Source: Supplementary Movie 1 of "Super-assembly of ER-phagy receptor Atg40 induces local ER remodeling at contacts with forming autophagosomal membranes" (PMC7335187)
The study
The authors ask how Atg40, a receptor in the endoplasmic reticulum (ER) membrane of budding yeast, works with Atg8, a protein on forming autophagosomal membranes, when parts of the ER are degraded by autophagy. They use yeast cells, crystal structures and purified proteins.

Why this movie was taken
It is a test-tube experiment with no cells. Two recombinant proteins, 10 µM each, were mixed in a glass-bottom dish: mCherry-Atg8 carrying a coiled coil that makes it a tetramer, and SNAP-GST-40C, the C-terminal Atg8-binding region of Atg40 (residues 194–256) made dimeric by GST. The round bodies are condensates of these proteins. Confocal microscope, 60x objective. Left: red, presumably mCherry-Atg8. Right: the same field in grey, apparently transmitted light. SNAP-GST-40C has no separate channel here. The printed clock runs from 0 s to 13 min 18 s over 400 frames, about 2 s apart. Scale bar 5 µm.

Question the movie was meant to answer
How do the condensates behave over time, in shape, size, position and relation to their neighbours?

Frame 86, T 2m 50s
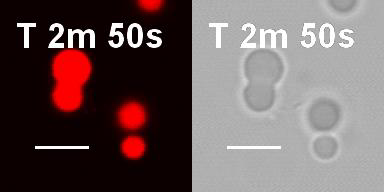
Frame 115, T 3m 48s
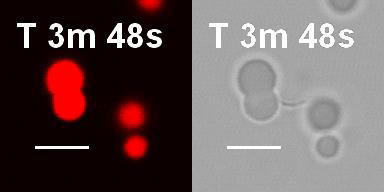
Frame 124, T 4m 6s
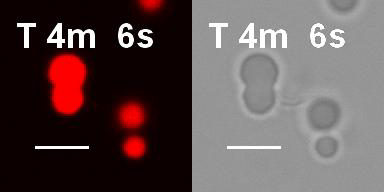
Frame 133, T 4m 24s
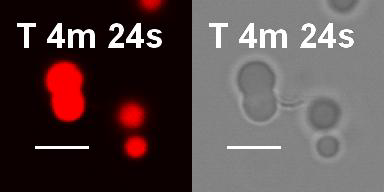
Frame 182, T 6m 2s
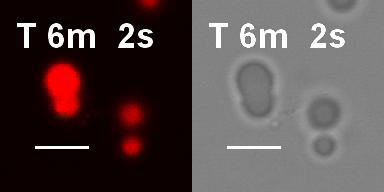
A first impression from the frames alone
The fused body swings as if hinged, instead of diffusing freely. The body makes repeated rigid swings of up to about 1 µm and 10 to 15°, with shift and turn tightly coupled about a point roughly 3.7 to 4 µm to its side. Its neighbours barely move, which rules out stage drift. Its excursions stay limited, although a free particle of this size should wander further. The thin thread lies where a link would have to be, and it bows, sharpens and fades with the swings. The joint carries the motion without visible bending, so the condensate behaves as a solid over seconds while it relaxes like a liquid over minutes. A thermally driven condensate on a natural tether could therefore serve as a mechanical probe of both the link and the material. That the thread is the link remains a guess.

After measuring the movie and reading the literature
Fused protein droplet swings like a tethered pendulum
In a test-tube movie, one pair of merging protein droplets does not drift freely but rocks for 13 minutes about a spot outside itself, close to a thin thread that leads towards a nearly motionless neighbour.

The tests that would settle the cause, cutting the thread or imaging in depth, cannot be run on this file, and there is one body in one movie. What can be settled is the motion itself.

Two touching condensates merge slowly, and as they do the pair rocks. With slow drift removed, the centre moves 0.30 µm (sd) in y but only 0.045 µm in x, while the larger neighbour moves about 0.01 µm. Height and angle are locked in 9 of 9 windows (r = -0.82 to -0.94), and the lock survives removal of focus changes in 7 of 7. Transmitted-light registration agrees in 3 of 3 windows. The rocking is there from frame 1, earlier than the reader wrote.

Such a lock means turning about a point outside the body. In all nine windows that point lies to the right, and turning about it accounts for 67-88% of the fast motion. Its place is less certain than I first wrote: estimates span x = 94-125 px, from the thread's near half to just inside the edge of the larger condensate.

That the thread is the link is inferred, at about 70%. For it: the position, and a fading of the thread with upward swings that exceeds control boxes in 4 of 7 windows. Against it: in 3 of 7 windows the fading is not specific; the thread does not swing visibly in plane (r = -0.15); and only 1 of 4 windows shows a moving near part with a quieter far part. A glass contact or unseen link is not excluded.

'Hinge' should be read loosely. A bending rod gives a similar still point, the image is a projection, and over the whole movie the centre orbited 27-33° while the body turned 47°. 'Solid over seconds' is not shown: thermal forces would barely deform a liquid drop either, and a small bend does follow the swing in 2 of 5 windows. Ordinary heat is enough as driver: predicted relaxation is about 1 s in water, and the measured few seconds is reasonable near glass.

The paper reports slow coalescence and semi-liquid droplets. Its still figure of this experiment shows no thread. Brownian motion of condensates and its suppression by tethers is known, as is reading stiffness from tethered particles. What remains new is one example with a remote pivot beside a visible thread. Whether the thread is Atg8-Atg40 material or debris is open: its faint red signal is confounded by halo and compression. The SNAP-dye channel and a z-stack would answer that first.

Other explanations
1. Stage drift, scan jitter or codec artefact: under 2%; neighbours move far less, two channels agree.
2. Focus change faking the coupling: under 3%; 7 of 7 windows keep r of -0.87 to -0.93 after removing neighbour focus. Clock-text error: under 3%; registration away from the text agrees.
3. Pivot on a sticky glass contact under the body: about 10%; the still point lies outside the body (half-width about 2 µm), but 3D tilt could displace the projected pivot.
4. An unseen second link, or a thread fixed to glass rather than to the neighbour: about 15%; the far anchor is unresolved.
5. Flow or convection as driver: about 10%; no dominant spectral line, but the steady neighbours may be stuck down.
6. Thread is debris rather than condensate material: about 50%, undecided; this concerns its identity only. Faint red at thread rows, about +3 to +8 grey levels against none on the mirrored side, is confounded by halo from two bright bodies and blocky compression.

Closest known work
Nearest: PMC12262706 (opened, passages): whole protein condensates translate and rotate by Brownian motion; surface tethers suppress it. Same: thermal motion of condensates limited by tethers. Differs: deliberate short tethers to glass; no long thread or remote pivot in the passages read.
PMC4685436 (opened): tether stiffness from tethered-particle motion by equipartition. Same principle; quantum dots on motor proteins.
PMC8875184 (opened): theory of a grafted stiff filament with hinge and bead. Same geometry; theory only.
PMC11027135 (opened): droplets and fibres from one designed polypeptide. Fibres alongside droplets; no tethered motion in the passages read.
PMC10876603 (abstract only): microtubule bundles protruding from condensates.
PMC7335187 (source, opened): coalescence only.
Left as new: one example of a merging condensate rocking about a remote point beside a visible thread, in this protein system.

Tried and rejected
- Still point constant within 0.6 µm: withdrawn; true of four windows, but nine windows span 1.9 µm.
- Thread fading as evidence throughout: narrowed to 4 of 7 windows; controls fail or match in the others.
- Near columns move, far columns still: 1 of 4 windows only.
- Thread as rigid in-plane arm: not supported (r = -0.15).
- Circle fit to the centre's path: dominated by drift and shape change.
- Periodic motion: no dominant line.
- One hinge for fast and slow motion: rejected; orbit 27-33° while the body turned 47°.
- Step fit, frames 331-364: poor (r = -0.51), body defocused.

